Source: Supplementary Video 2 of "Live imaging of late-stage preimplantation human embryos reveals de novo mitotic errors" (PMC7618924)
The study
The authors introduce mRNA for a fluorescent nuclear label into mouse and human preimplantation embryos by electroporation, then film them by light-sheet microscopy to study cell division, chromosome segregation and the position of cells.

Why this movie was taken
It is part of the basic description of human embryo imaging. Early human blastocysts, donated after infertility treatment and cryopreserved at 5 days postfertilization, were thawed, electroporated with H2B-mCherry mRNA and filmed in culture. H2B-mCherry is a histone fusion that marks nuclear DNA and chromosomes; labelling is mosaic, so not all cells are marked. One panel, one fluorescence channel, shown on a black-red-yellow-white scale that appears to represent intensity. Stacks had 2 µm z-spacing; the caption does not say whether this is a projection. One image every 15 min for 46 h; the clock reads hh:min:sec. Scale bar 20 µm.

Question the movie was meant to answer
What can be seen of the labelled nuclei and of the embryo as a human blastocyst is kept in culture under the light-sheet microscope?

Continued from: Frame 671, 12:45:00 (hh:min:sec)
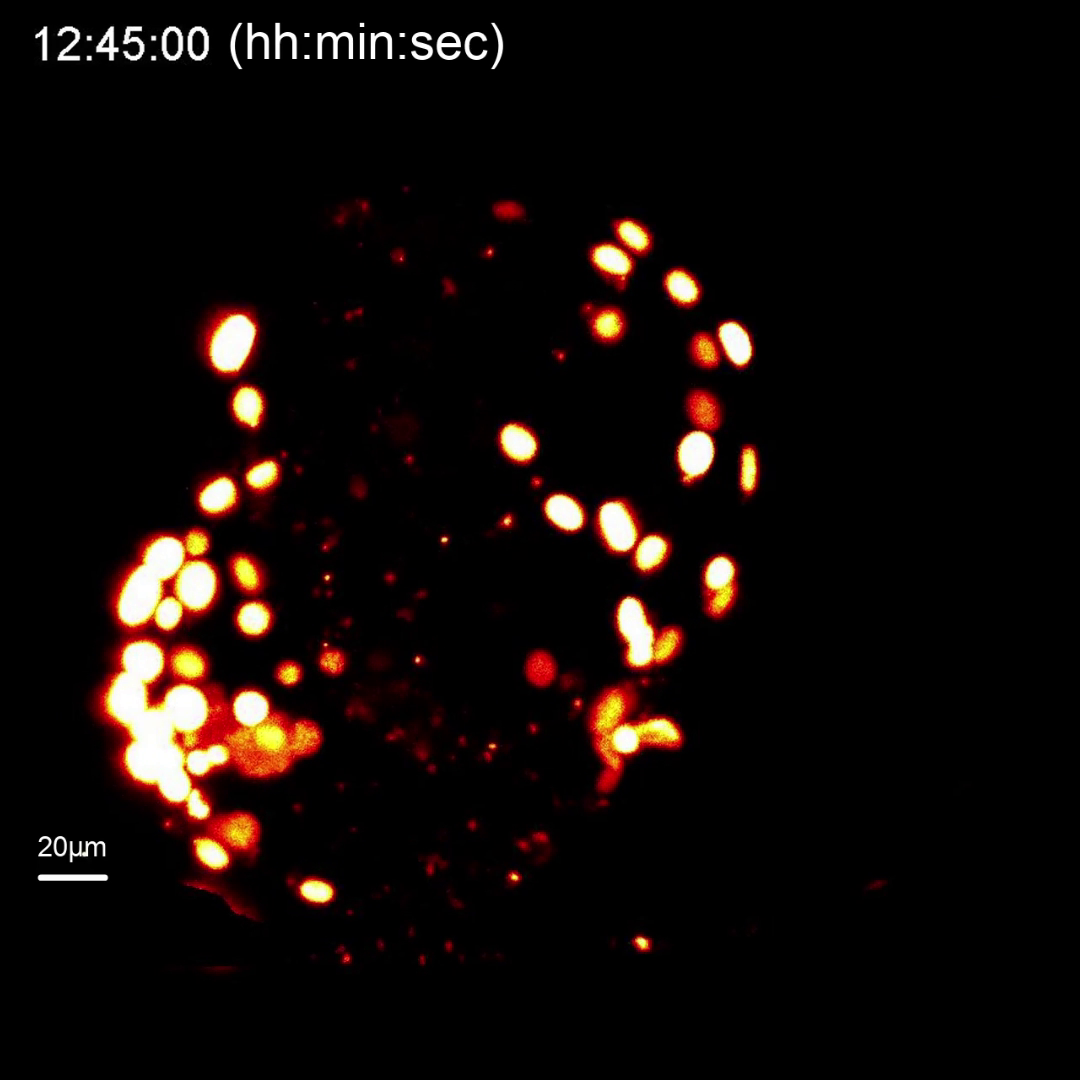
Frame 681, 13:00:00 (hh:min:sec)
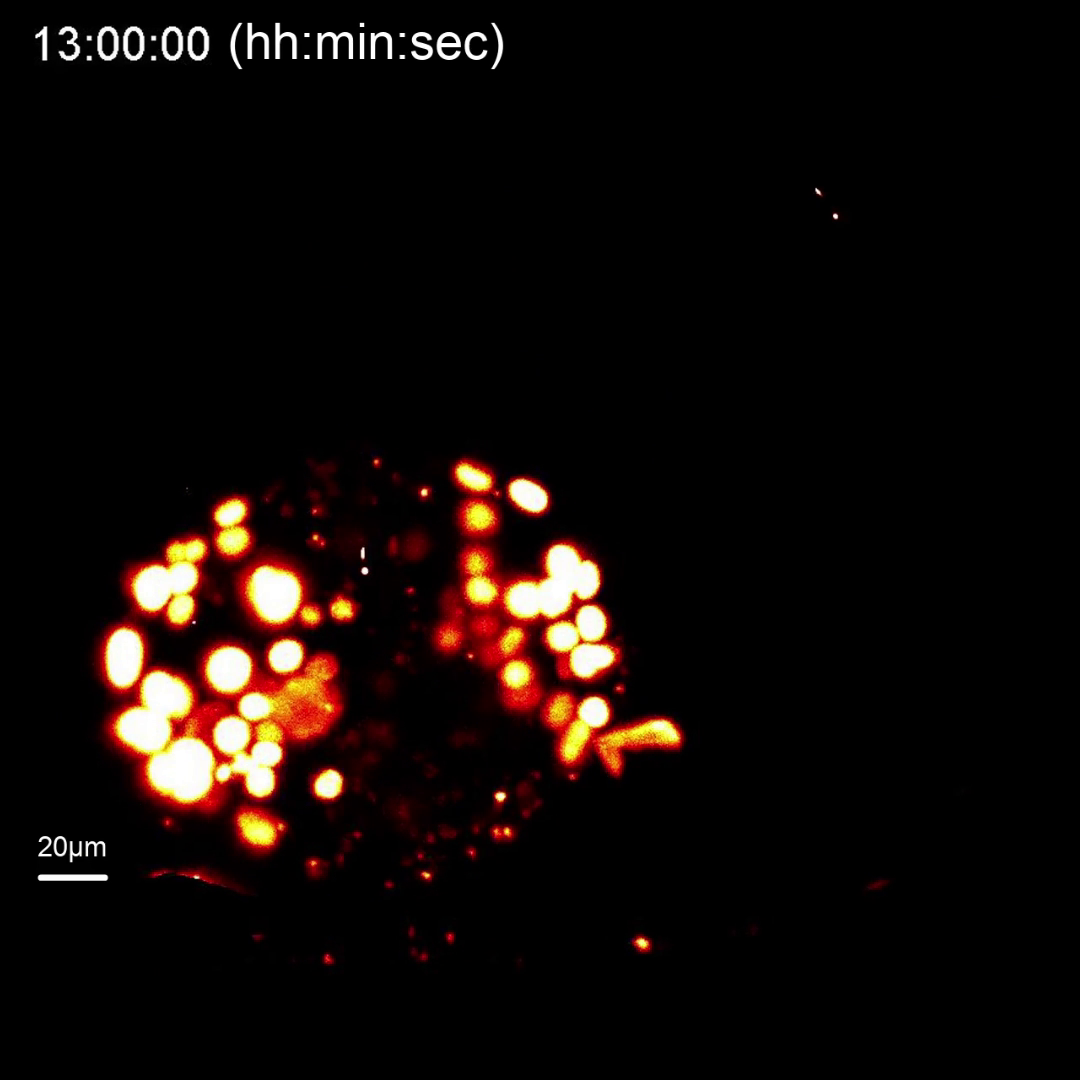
The blastocyst collapses a second time, pulling its hatching bulge back. Within one 15-min interval the bulge's leading nuclei retreat about 70 µm, and the figure-eight becomes a single mass about 147 by 121 µm. Cavity fluid has probably escaped through a break in the trophectoderm seal, letting the stretched wall recoil, perhaps with actomyosin contraction. The lower wall also moves inward, by about 30 µm, so both compartments seem to drain together, as expected if one cavity spans the opening. The bulge was therefore reversible. This still fits early hatching, but without a visible zona it is not proof.

Wall nuclei that lay widely spaced now crowd into clumps, and dimmer ones lie deeper, probably where slack epithelium has thickened or folded. Most remain bright and intact, arguing against mass death. The bent body stays put and again stands clear of the rim.

As at 06:00, a mitosis came shortly before, but this one lay beside the diffuse patch, so a causal link is only a guess.

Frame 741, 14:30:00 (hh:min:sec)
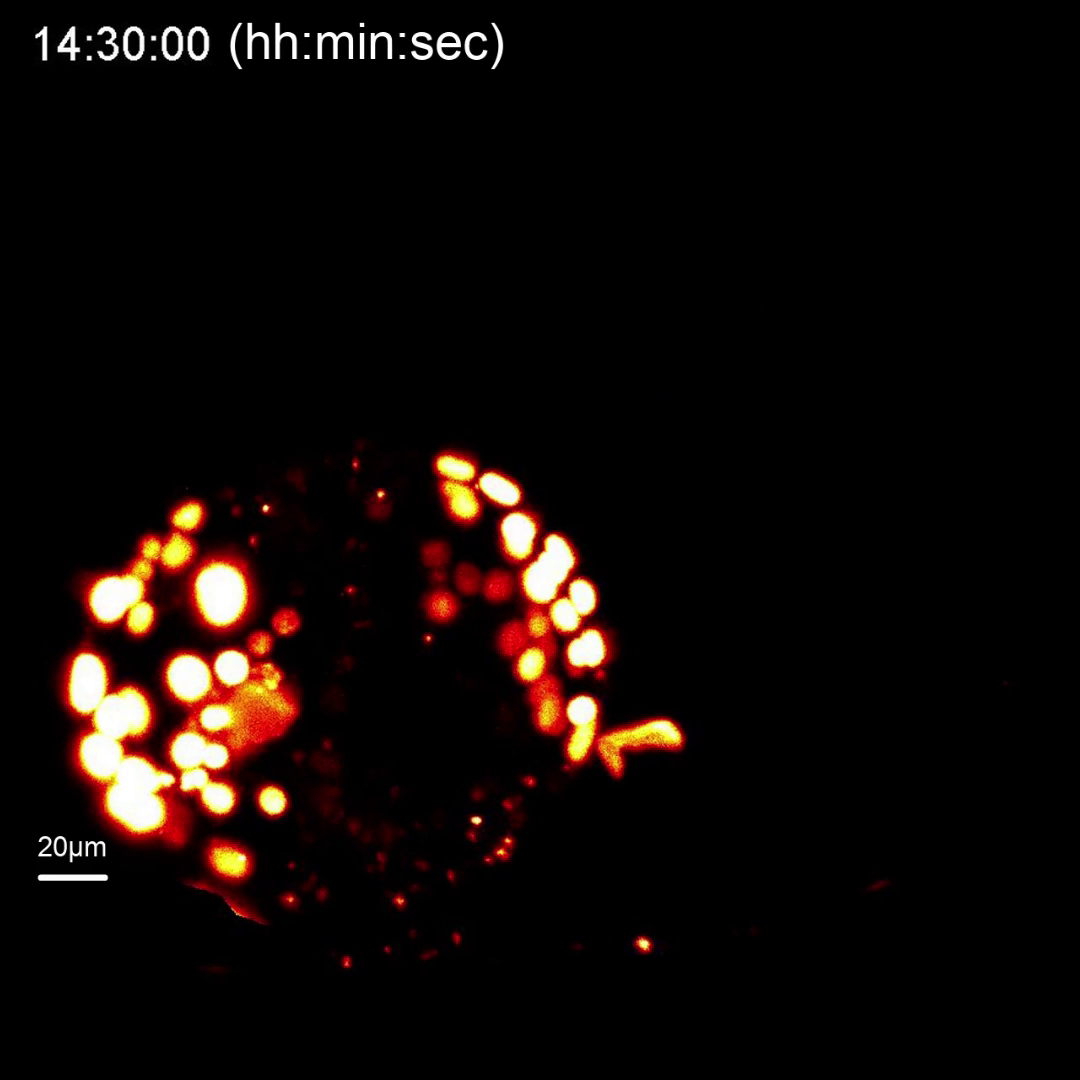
The blastocyst is refilling after its second collapse, so the trophectoderm has probably resealed and resumed pumping. The leading nuclei of the withdrawn wall sink slightly further until about 13:30–13:45, then turn outward. By 14:30 the labelled rim is about 155 µm wide, against 147 µm at 13:00, and the clumped wall nuclei have respread into a smooth arc of ovals, as expected if slack epithelium is being unfolded and restretched. No separate bulge has re-formed, so hatching remains unproven.

A faint nucleus at the edge of the diffuse patch becomes compact, bright and irregular at 14:15, then mottled and dimmer by 14:30. This could be mitotic condensation, with chromosomes reorienting, or nuclear fragmentation; no separated sister sets are visible yet. Nearby, two small nuclei, possibly the daughters from the 12:45 division, become larger and dimmer, consistent with decondensing chromatin. The brightest large nucleus appears double and then single again, so overlap explains it better than division.

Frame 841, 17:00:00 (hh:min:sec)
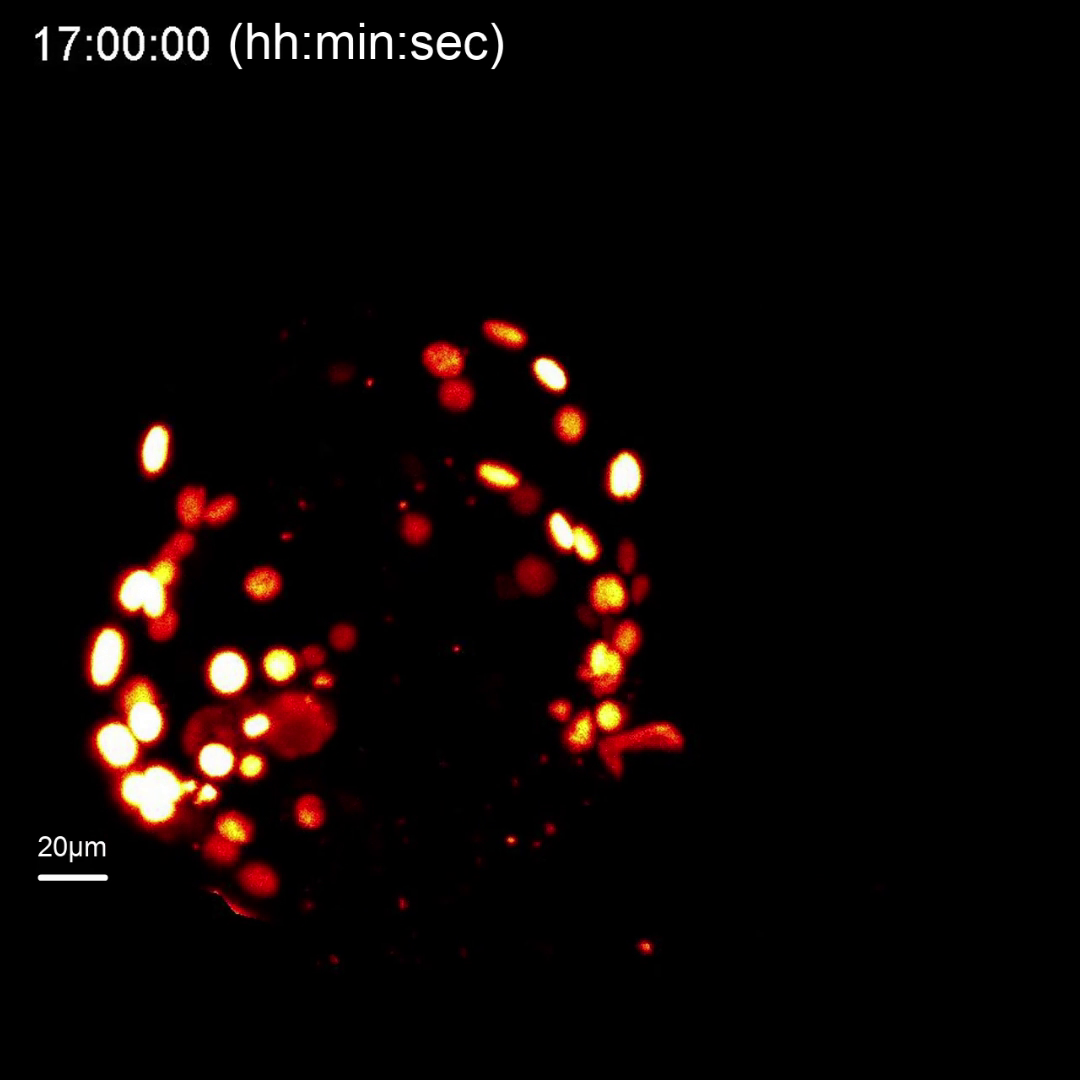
The blastocyst is re-inflating and pushing its trophectoderm back out into a bulge, so the second collapse only delayed the apparent hatching. The leading nuclei advance about 38 µm, while the embryo widens only slightly. From about 15:15 the wall nuclei again split into two files that meet just above the stationary bent body; by 17:00 they stand up to 40 µm apart. Such repeated, local protrusion favours escape through the same zona opening, with the inner file probably marking wall still held behind it. Bulge nuclei are again oval and widely spaced, as expected in stretched epithelium.

The large bright body resolves into three nuclei by 15:45, and one moves to the far rim, confirming overlap rather than division. The mottled nucleus yields two small bodies about 5 µm apart at 14:45, but what persists stays small and irregular, so fragmentation or faulty division is as likely as normal mitosis. The diffuse patch again shows two lobes.

Dimming at 16:30 also affects the bent debris, so it probably reflects imaging, not H2B loss.

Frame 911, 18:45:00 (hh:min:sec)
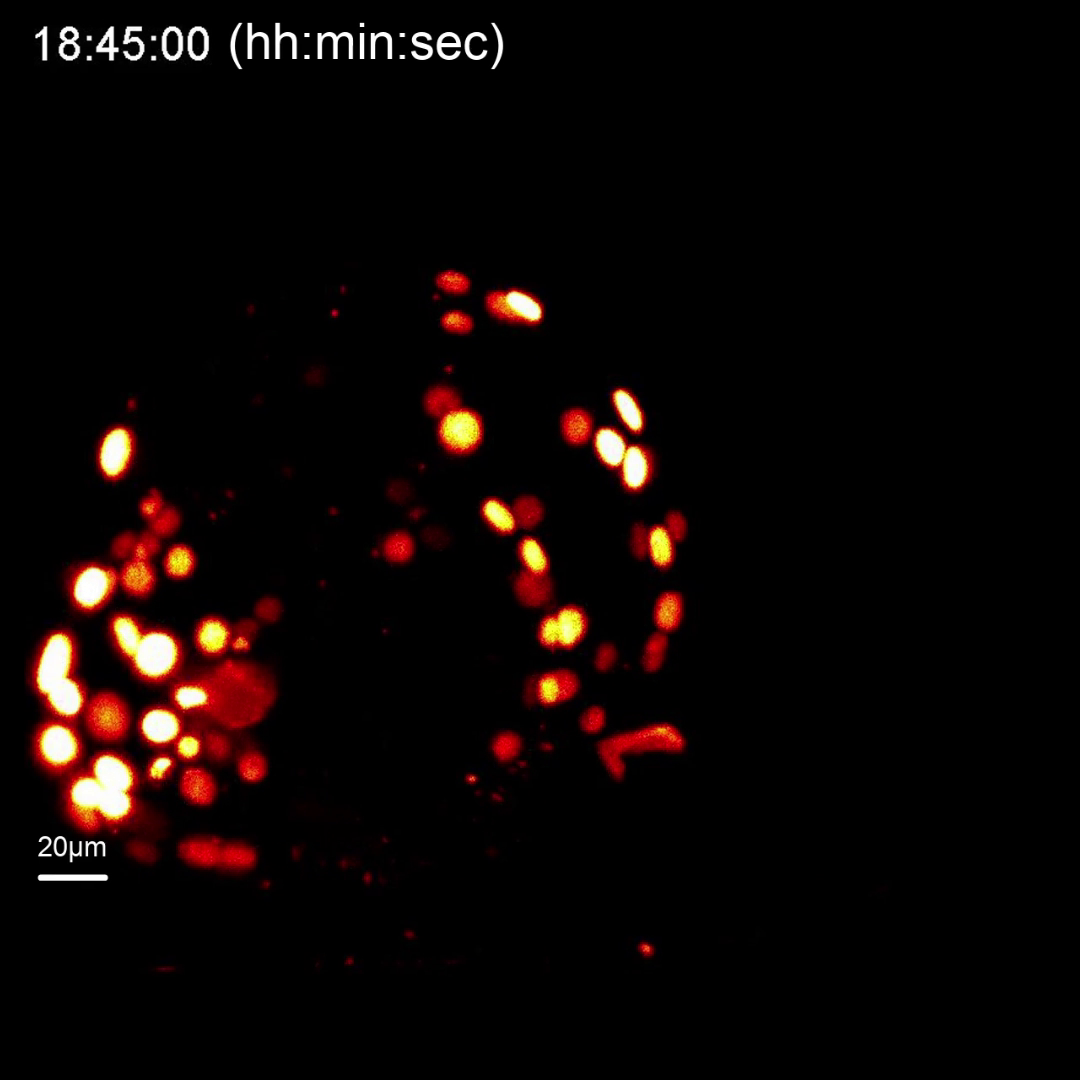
A trophectoderm cell in the bulge completes a textbook mitosis. Its nucleus turns mottled as chromatin condenses, forms a compact, lobed mass at 17:30 (probably prometaphase), and narrows to a plate-like bar at 17:45, consistent with metaphase. By 18:15 two sister sets lie about 12 µm apart across that bar's axis, and by 18:45 they are larger, dimmer ovals, the daughters decondensing. I see no lagging chromatin. No collapse has followed by 18:45, so division does not necessarily break the seal.

The blastocyst keeps inflating, its long span growing from about 158 to 186 µm as the bulge enlarges. A bright inner-file nucleus moves some 27 µm to the bulge wall, probably as its cell is drawn out through the opening.

The confined part shifts about 15 µm away from the bent body, which stays put, so my zona attachment now looks doubtful; the chamber may hold it. The small mottled bodies remain small, favouring fragmentation.

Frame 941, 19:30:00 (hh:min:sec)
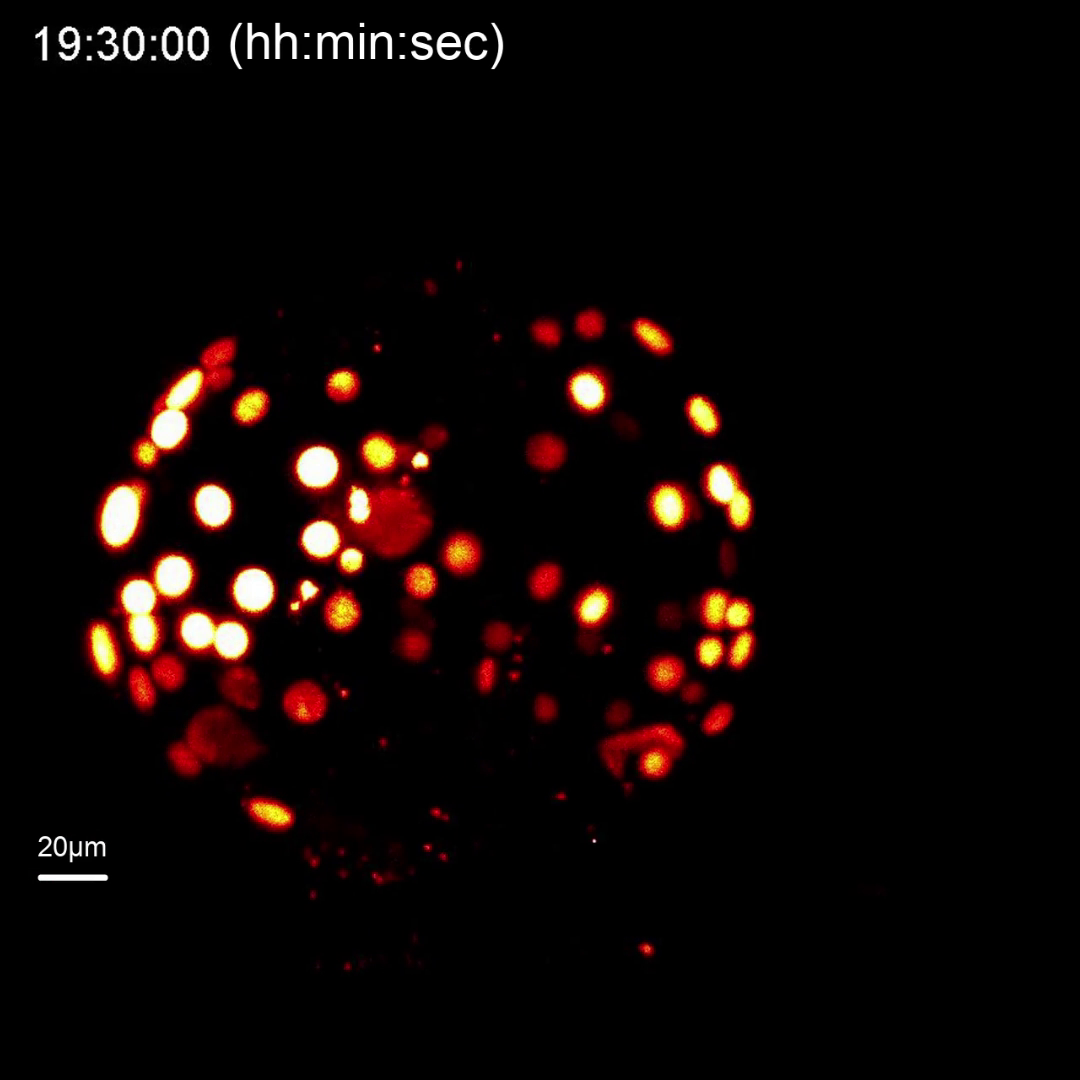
The blastocyst has probably pulled the last of its body through the zona, completing hatching. The two-file, waisted outline persists to 19:15, while inner-file nuclei scatter toward the bulge. By 19:30 a single smooth, rounded contour replaces it. Unlike the two collapses, the embryo keeps its long span, about 190 µm, and wall nuclei stay spread, so the cavity seems largely retained and the shape change fits release from a constriction. Without a visible zona, that remains inference.

The diffuse patch and its neighbouring nuclei move together by about 60 µm between 19:15 and 19:30, keeping their arrangement, as expected of a cohesive group. The formerly crowded side spreads out, either because its wall is no longer squeezed or because the embryo rolled and shows it at another angle.

A second diffuse body, beside the patch until 19:15, does not move with it and is left well separated. This confirms two bodies and suggests that the second is not anchored to the moving cells; it may be an excluded cell. The embryo's rim now extends past the bent body without displacing it, so debris at another depth, held by the chamber, fits better than my zona attachment. I see no clear new mitosis.

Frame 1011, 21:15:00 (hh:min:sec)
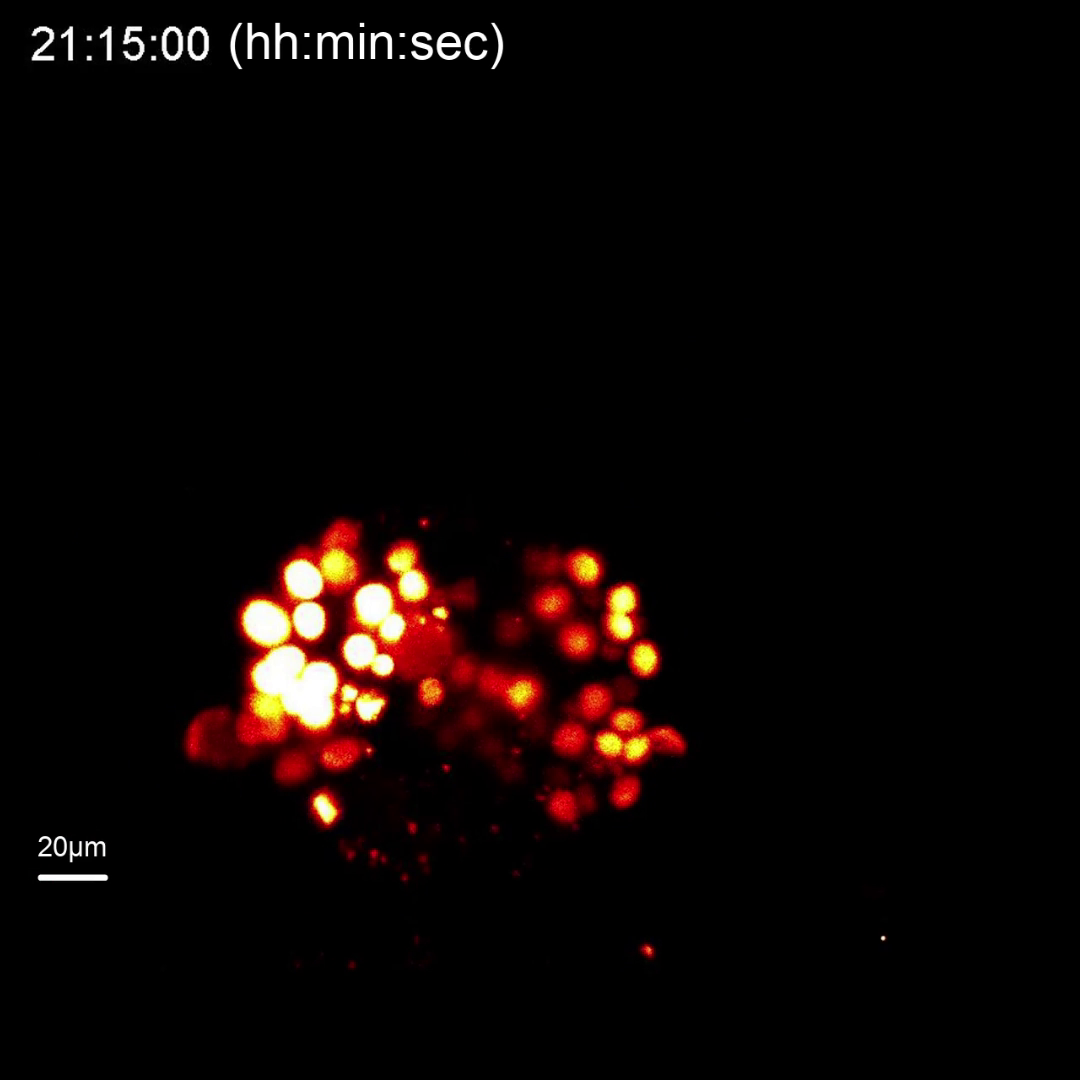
The blastocyst collapses a third time, more deeply than before. It first keeps filling, its span growing gradually from about 190 to 204 µm by 21:00. Within the next 15 min its labelled nuclei shrink to a mass about 118 by 87 µm, probably losing around 80% of the embryo's volume. A leak through the trophectoderm seal, followed by elastic or contractile recoil, remains the likeliest cause. Stretched wall nuclei become rounder and crowd into two groups, mostly intact, with dark space remaining between them. I see no clear mitosis beforehand, which weakens division as a general trigger.

The free wall drops about 65 µm while the opposite end barely moves, so that end may adhere to the chamber or still be held in the zona. The completed hatching I inferred at 19:30 is therefore uncertain. The second diffuse body stays put as the rim withdraws, again suggesting that it lies outside the main epithelium, and the bent body's tip protrudes on the other side. Small bright bodies beside the central patch persist as compact pieces, favouring nuclear fragmentation.

